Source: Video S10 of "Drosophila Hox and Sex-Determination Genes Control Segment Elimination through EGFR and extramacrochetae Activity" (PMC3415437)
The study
The authors ask how Hox and sex-determination genes shape the seventh abdominal segment (A7), which differs between adult male and female Drosophila. They film living pupae and follow the histoblasts, the small diploid precursors of the adult abdominal epidermis, which replace the large larval epidermal cells.

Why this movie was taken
It is part of the basic description of histoblasts in the male A7, in a male pupa with no added mutation. The genotype is (p)esg-Gal4 UAS-GFP, which permanently labels histoblasts with GFP (green); there is no second marker. Single panel, live confocal imaging, from about 42 to 50 h after puparium formation. Z stacks were taken every 5 min, instead of the usual 10; the file's 77 frames would cover only about 6.3 h at that rate, so exact frame times are unsure. Posterior is at the top. The matching figure also labels the genitalia. Whether frames are single optical sections or projections is not stated for this movie. Scale bar 50 µm.

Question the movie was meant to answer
What do the labelled A7 histoblasts do over this period, and does the shape or extent of the epithelium there change?

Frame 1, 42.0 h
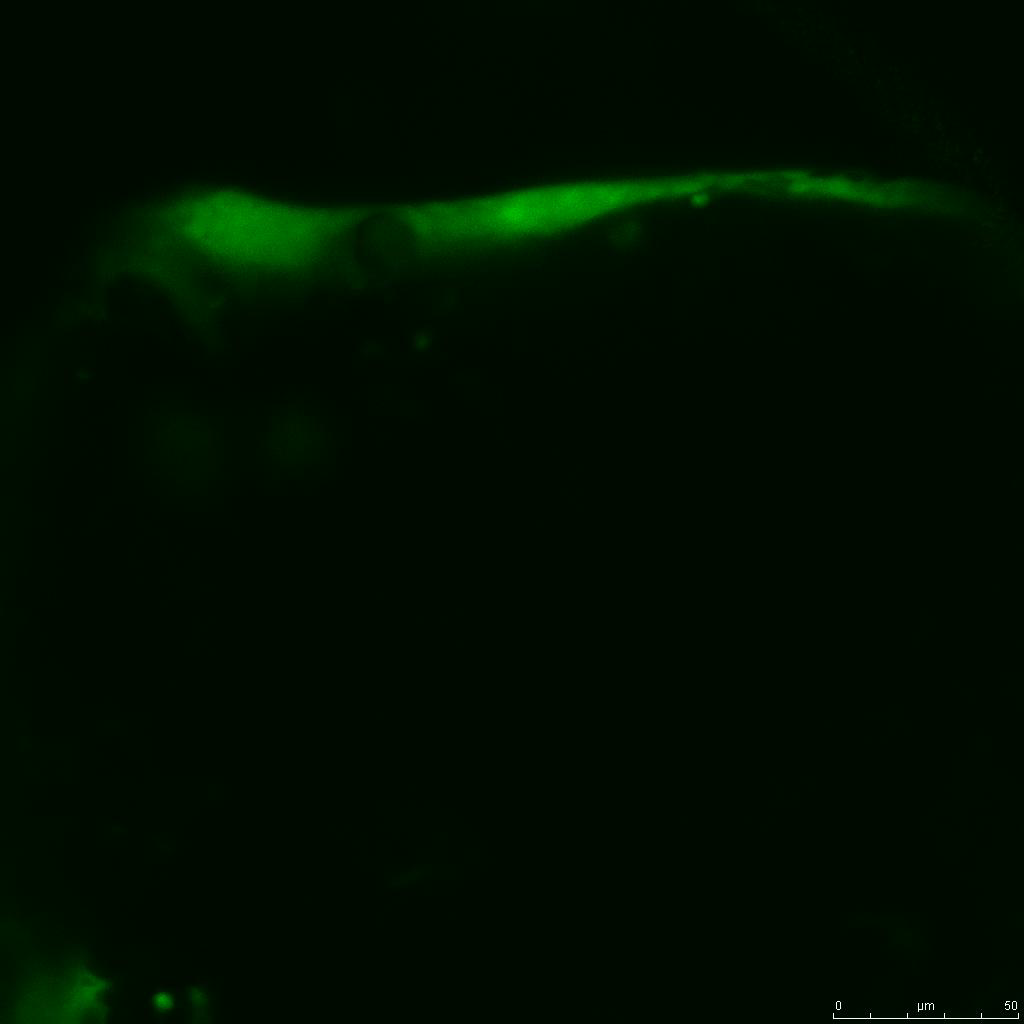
The adult abdominal epidermis is built by histoblasts, small diploid cells that divide, spread and replace the large polyploid larval epidermal cells, which in other segments are known to be squeezed out of the sheet and engulfed by haemocytes. Because esg-driven GFP marks histoblasts permanently, the signal reports lineage and position rather than current *escargot* activity. In females A7 forms a normal segment, whereas adult males lack a visible A7, under control of the Hox gene *Abdominal-B* and the sex-determination pathway. This movie asks how an unmutated male A7 epithelium behaves on its way to that outcome.

At 42 h the histoblasts already form a nearly continuous layer, seen as a narrow band about 200 µm long at the posterior edge of the abdomen, probably cut close to edge-on. The band is thin along one stretch and up to about 20 µm thick elsewhere, which could mean taller or folded epithelium, or simply an oblique view. Individual cells cannot be resolved. A rounded unlabelled body about 15 µm wide indents its inner side, perhaps a remaining larval cell or a haemocyte. A few labelled specks lie beneath the sheet; they could be detached histoblasts or engulfed debris, but one frame cannot show where they came from.

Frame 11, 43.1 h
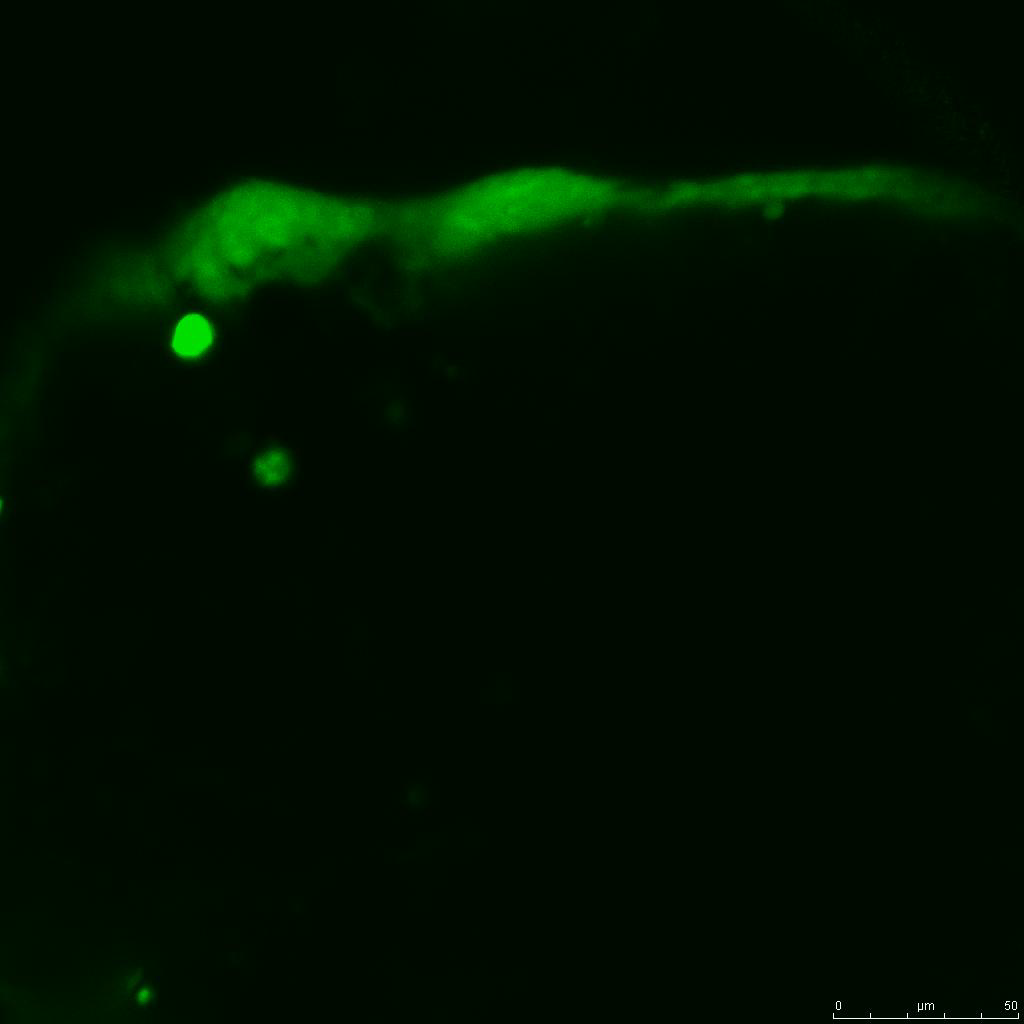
The A7 epithelium is becoming more contoured without getting shorter. Its lateral part bulges outward and deepens from about 20 to 30 µm, and the middle part also thickens, leaving a thin neck between them, while the whole band still spans roughly the same length. The histoblasts may be crowding, elongating or starting to fold, but a tilting sheet or a shift of focal plane would look similar.

The unlabelled body that indented the sheet now lies about 10 µm deeper, faintly outlined, with weakly labelled tissue above it. That fits a larval cell leaving the layer or a haemocyte moving away. Rounded unlabelled bodies also press into the lateral tissue early on and give way to smaller gaps, so the inner surface is being remodelled.

Two labelled bodies, each about 10 µm wide, sharpen beneath the sheet. They were already there as blurs, and the brighter one moves toward the epithelium, so these frames do not show extrusion. They could be haemocytes carrying engulfed GFP or previously detached histoblasts.

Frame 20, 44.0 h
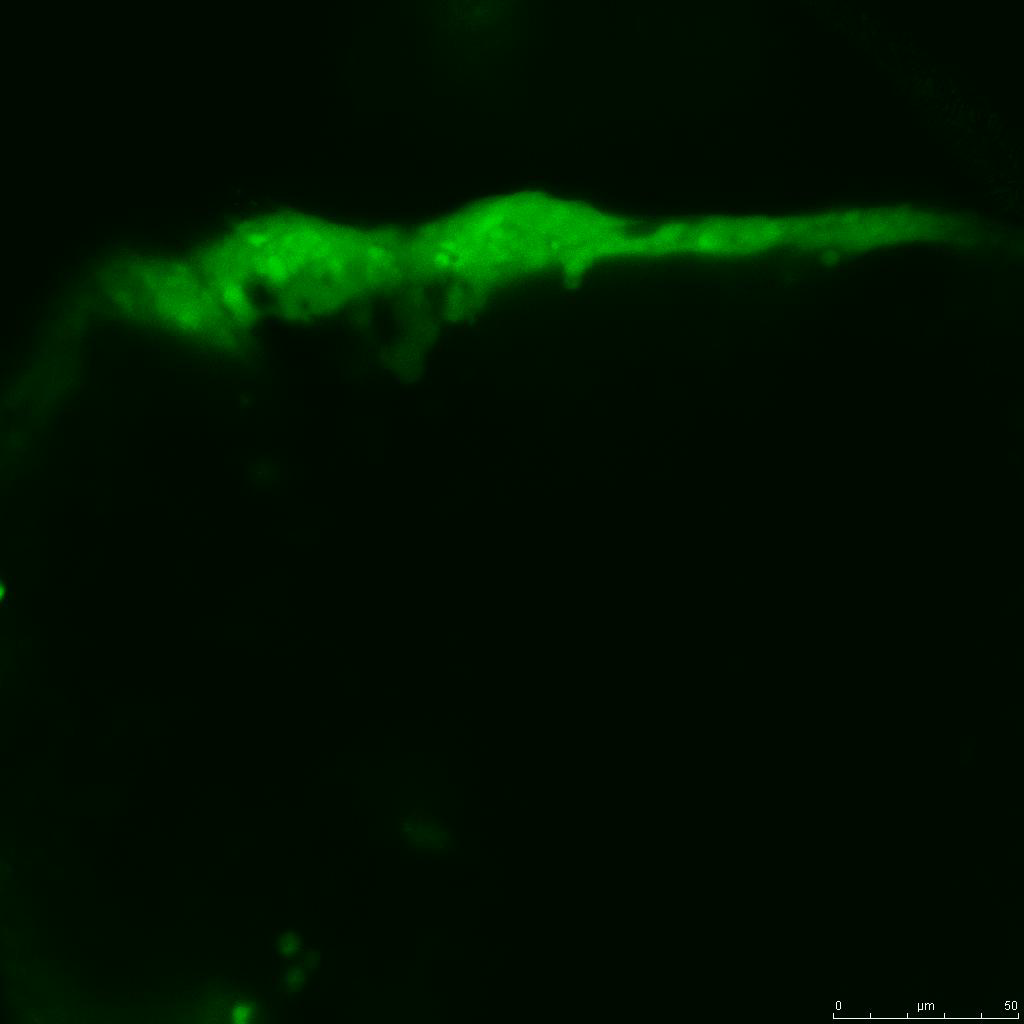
The A7 epithelium is reworking its inner face, and one labelled body now separates from it. A body about 7 µm wide rounds up against the middle lobe's inner face at 43.6 h, lies about 5 µm clear of it at 43.7 h, is dimmer and beside the lobe at 43.8 h, and is gone by 43.9 h. A delaminating or dying histoblast would fit, as would a haemocyte carrying GFP; the plane shifts at 43.7 h, so its depth is uncertain. Other small bright bodies within both lobes may be cells rounding up to divide or dying cells; without a nuclear or caspase marker I cannot tell.

Below the neck, the faint rim around the unlabelled body gives way to a weakly labelled lump, then to ragged projections reaching 15-20 µm inward with dark gaps between them. Histoblasts may be leaving here, or haemocytes may be gathering. The earlier "departing body" could equally have been a space enclosed by such cells.

The two bodies deeper in the cavity vanished between successive frames, which suits mobile haemocytes but does not prove it. The far lateral tissue brightens into a third lobe behind a notch. The sheet sits 6-12 µm farther anterior, but drift remains possible.

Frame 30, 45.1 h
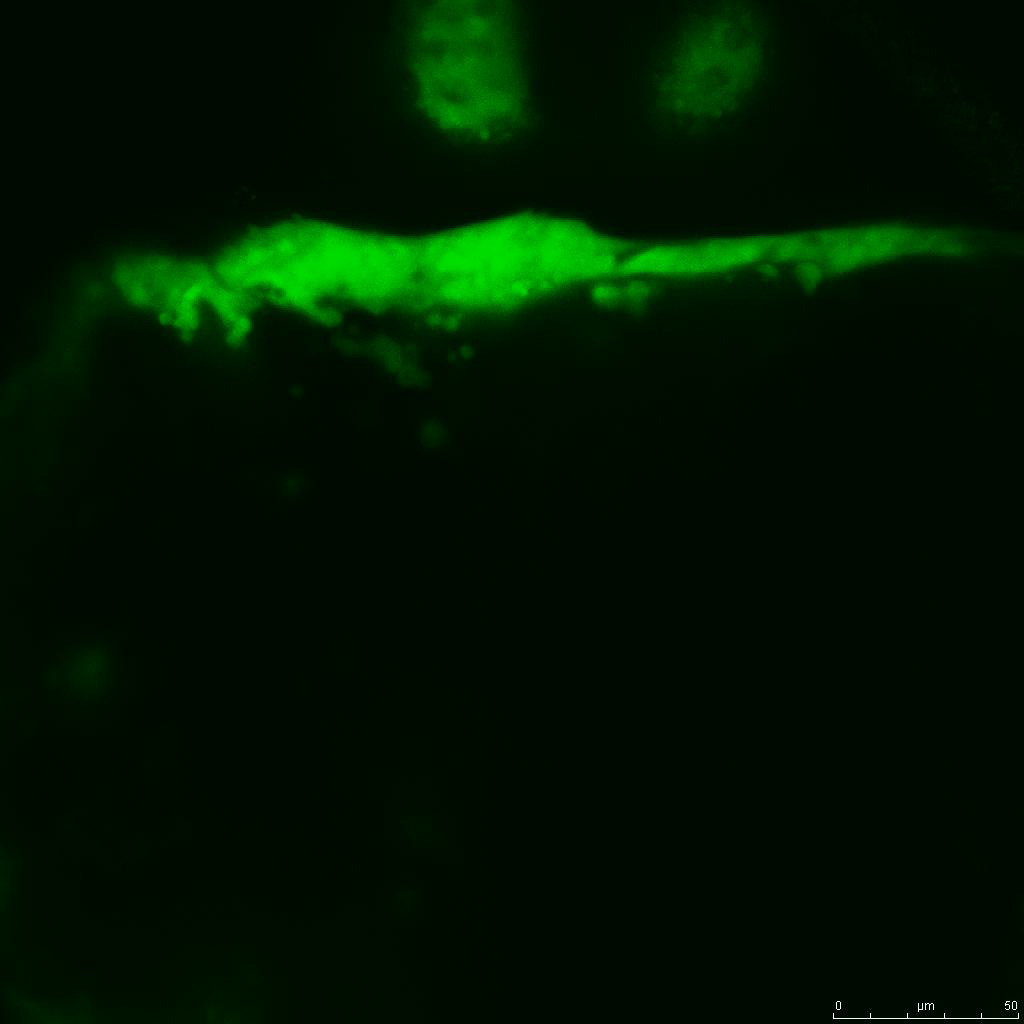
Labelled material is collecting beneath the A7 epithelium, which suggests that some histoblasts are leaving the layer. The ragged projection seen at 44.0 h breaks up into separate bodies, so it was probably a loose cluster rather than epithelium. A knob beside the thin arm swells and ends as a beaded cluster separated from the sheet by a dark gap; similar clusters line the lateral lobe. Another body, about 7 µm wide, appears to move deeper, to roughly 30 µm from the sheet. Dying histoblasts, or haemocytes loaded with their GFP, would both look like this.

The band still spans the field, but that length runs around the body, whereas A7 is lost from front to back, so it cannot show whether the segment is shrinking. The neck thickens inward and the middle lobe's outer bulge flattens slightly. Its signal looks more even partly because GFP now reaches the display limit there, which hides cell packing. A sharp cleft at the thin arm suggests overlap or folding.

Two labelled structures, about 30 µm wide, come into view posteriorly and extend toward A7. They are probably the genitalia: in another male of this study, with labelled membranes, the rotating genitalia enter the view as two such lobes.

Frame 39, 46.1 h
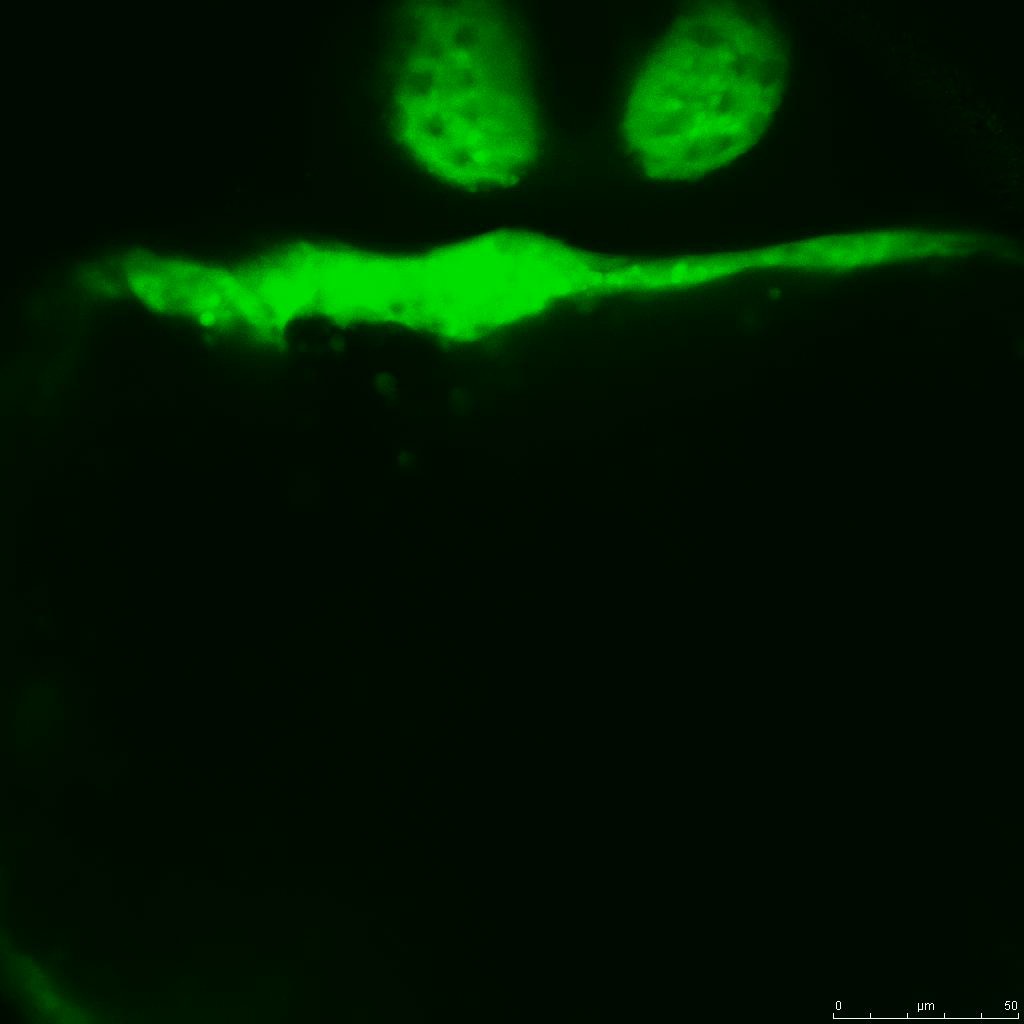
The A7 epithelium still seems to be shedding material inward, and the shed bodies are then dispersing. The clearest candidate is an elongated body about 10 µm long: at 45.6 h it projects from the middle lobe, then it is separate and fades by 45.8 h. This strengthens the case for histoblasts leaving, although a haemocyte touching the sheet would look the same. The beaded clusters under the thin arm disappear early, and the ragged lateral projections are gone by about 45.7 h.

By 46.1 h the inner face has a scalloped hollow with a rounded dark bay about 12 µm wide holding small labelled specks. Haemocytes carrying engulfed histoblast GFP would fit, but they are unmarked here.

The middle lobe swells from about 24 to 30 µm by 45.5 h, as the elongated body forms on its inner side, then eases to about 27 µm, so lasting crowding is not shown. The thin arm's cleft gives way to a continuous strip, weakening the folding idea. The genital lobes look broader and closer, their gap to A7 narrowing from roughly 23 to 12 µm. Their early back-and-forth shifts suggest focus contributes, but genitalia also draw nearer the abdomen in another male of this study.

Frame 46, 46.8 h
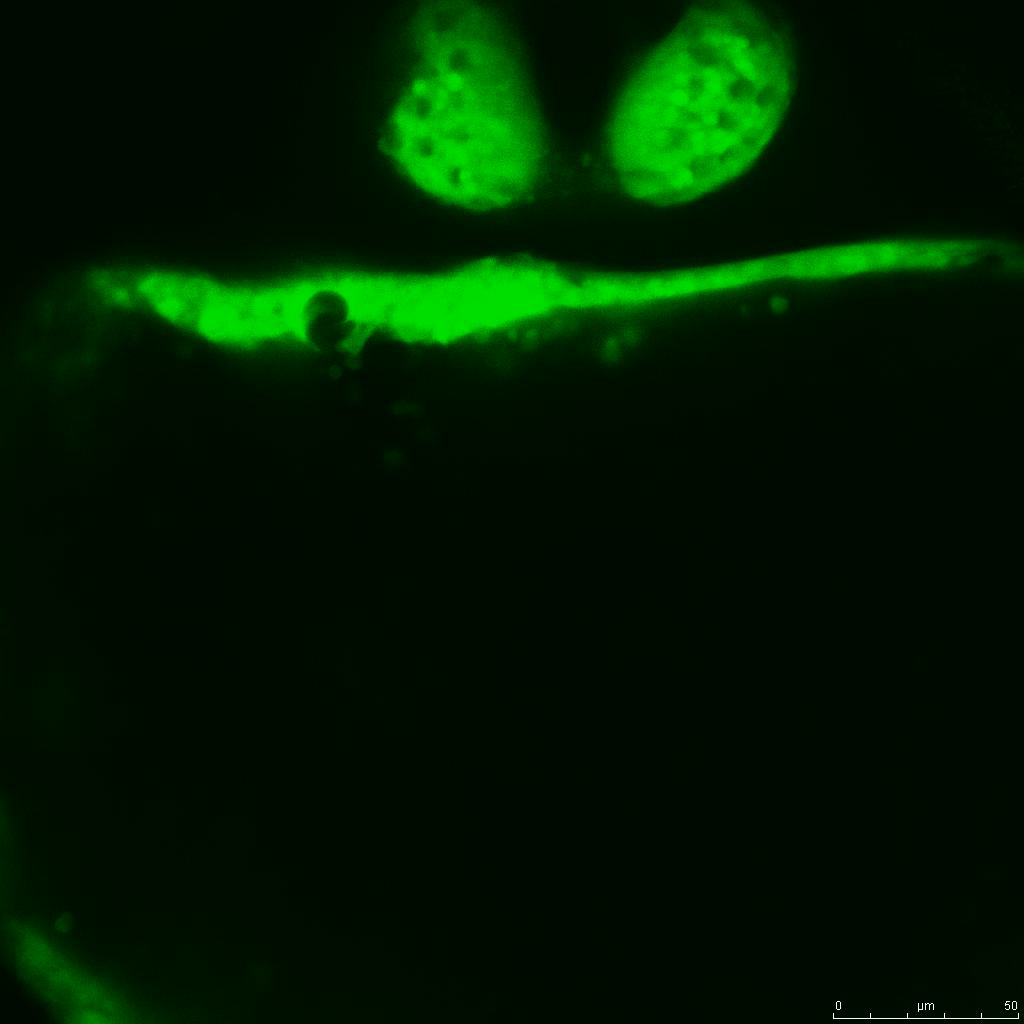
Histoblasts appear to keep leaving the A7 layer, with the clearest sequence so far. Along the thin arm, a swelling at 46.5 h becomes a lump attached to the inner face, then a beaded cluster just beneath it at 46.7 h. A fainter cluster next lies roughly 10 µm below the sheet and about 14 µm along, though it may not be the same one. Delaminating or fragmenting histoblasts would fit, as would haemocytes loaded with GFP and passing the sheet.

In the lateral lobe, the bay gives way to a sharply rounded unlabelled body enclosed by GFP-labelled tissue from 46.6 h. By 46.8 h it looks like two overlapping profiles open toward the body cavity. A haemocyte pushing into the epithelium is plausible, but a residual larval cell or a vacuole remains possible.

The middle lobe thins from about 30 to 23 µm as its outer bulge flattens, so crowding is not progressing there; cell loss or refocusing could contribute. The sheet keeps its length. The probable genitalia shift anteriorly together with A7, without closing the gap, so their earlier approach was not sustained.

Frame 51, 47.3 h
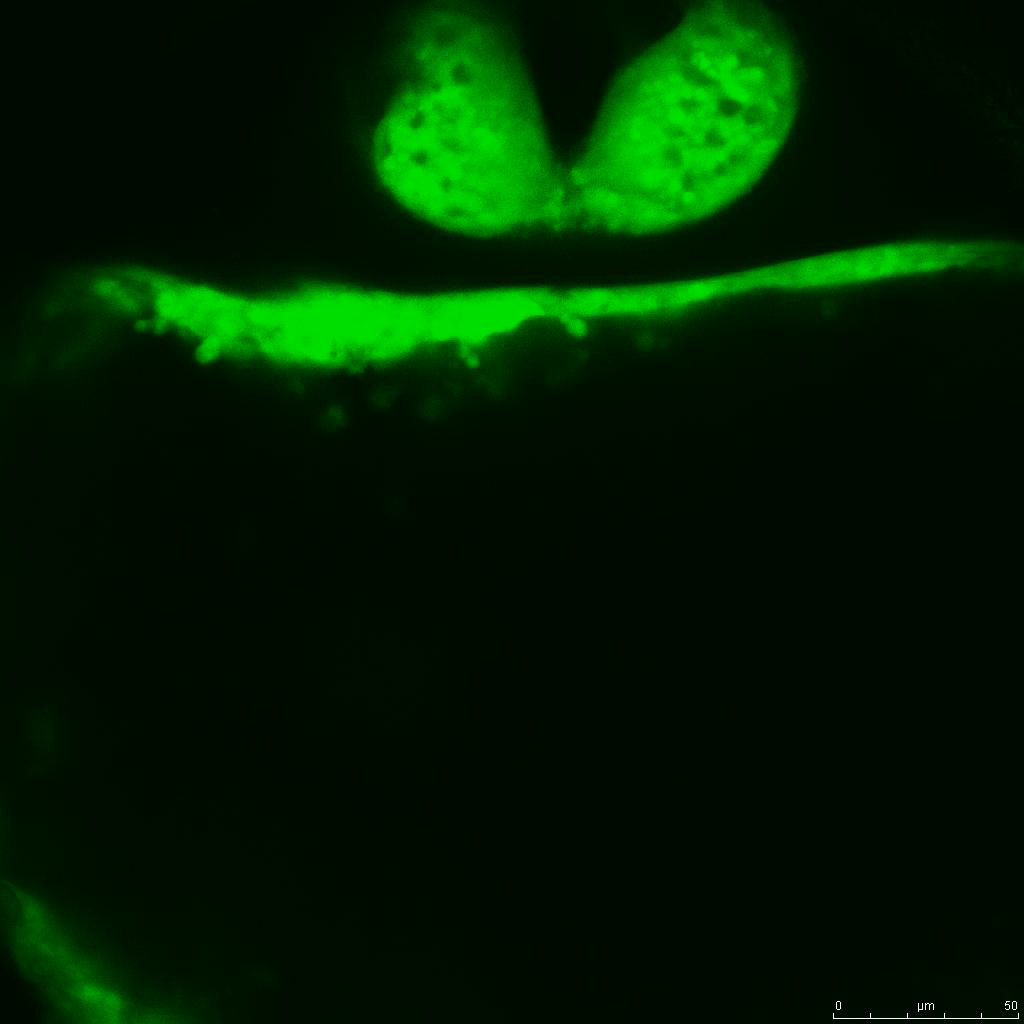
Histoblasts now appear to detach from the inner face at several sites, and this is the best evidence so far that A7 is losing cells inward. Two labelled bodies about 7 µm wide lie against or close to the sheet at 46.9 h. Both are clear of it by 47.1 h, and by 47.3 h one fading body lies roughly 15 µm deeper. As these separate, new beads stud the lateral lobe, middle lobe and neck. Delaminating or dying histoblasts would fit; haemocytes carrying their GFP could look the same.

The enclosed unlabelled body opens into a notch by 47.0 h, and the notch then fills in. A haemocyte withdrawing is plausible, though a vacuole or larval cell is not excluded.

The middle lobe thins from about 20 to 11 µm where its outer bulge was. The outer face there sinks about 7 µm while the far end of the thin arm barely moves and the pupal case stays still, so drift cannot explain it. The genital lobes, now joined by labelled tissue, advance about 7 µm in the same interval and the gap stays near 13 µm. The sheet may therefore be bowing in step with the genitalia, with cell loss adding to the thinning; a focal change could contribute.

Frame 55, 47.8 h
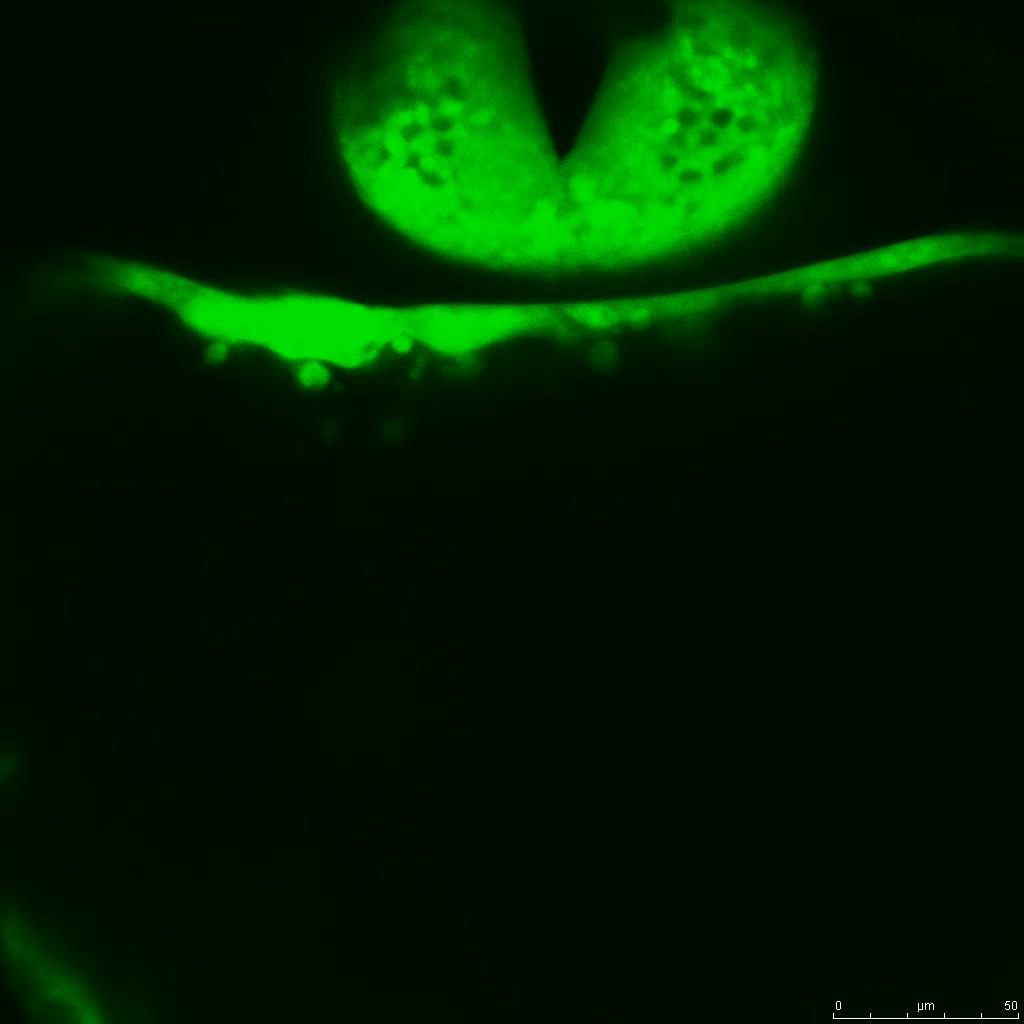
Histoblasts still appear to be shed inward, and a phagocyte is probably taking some of them up. A bead about 6 µm wide at the start of the thin arm rounds up against the inner face at 47.4 h, and by 47.5-47.7 h a narrow dark gap separates it from the sheet. At 47.8 h a fainter body lies roughly 10 µm below the arm, but I cannot be sure it is the same one.

Meanwhile, a rounded unlabelled body up to about 20 µm wide presses into the lateral lobe's inner face from 47.4 to 47.7 h, and at 47.5 h a labelled oval body 7-9 µm long lies inside its outline. This looks like an engulfed histoblast or fragment inside another cell, although the two could simply overlap in depth. The host need not be a haemocyte: in pupae, large free fat-body cells also move through the body cavity and can engulf debris at wounds (PMC6113741), and a larval cell is not excluded.

The change at 47.8 h is abrupt: the genital lobes become one broad body, their gap to A7 drops from about 14 to 7 µm, and the beads rearrange. After near-stasis this suggests refocusing, so it shows neither genital advance nor A7 thinning.

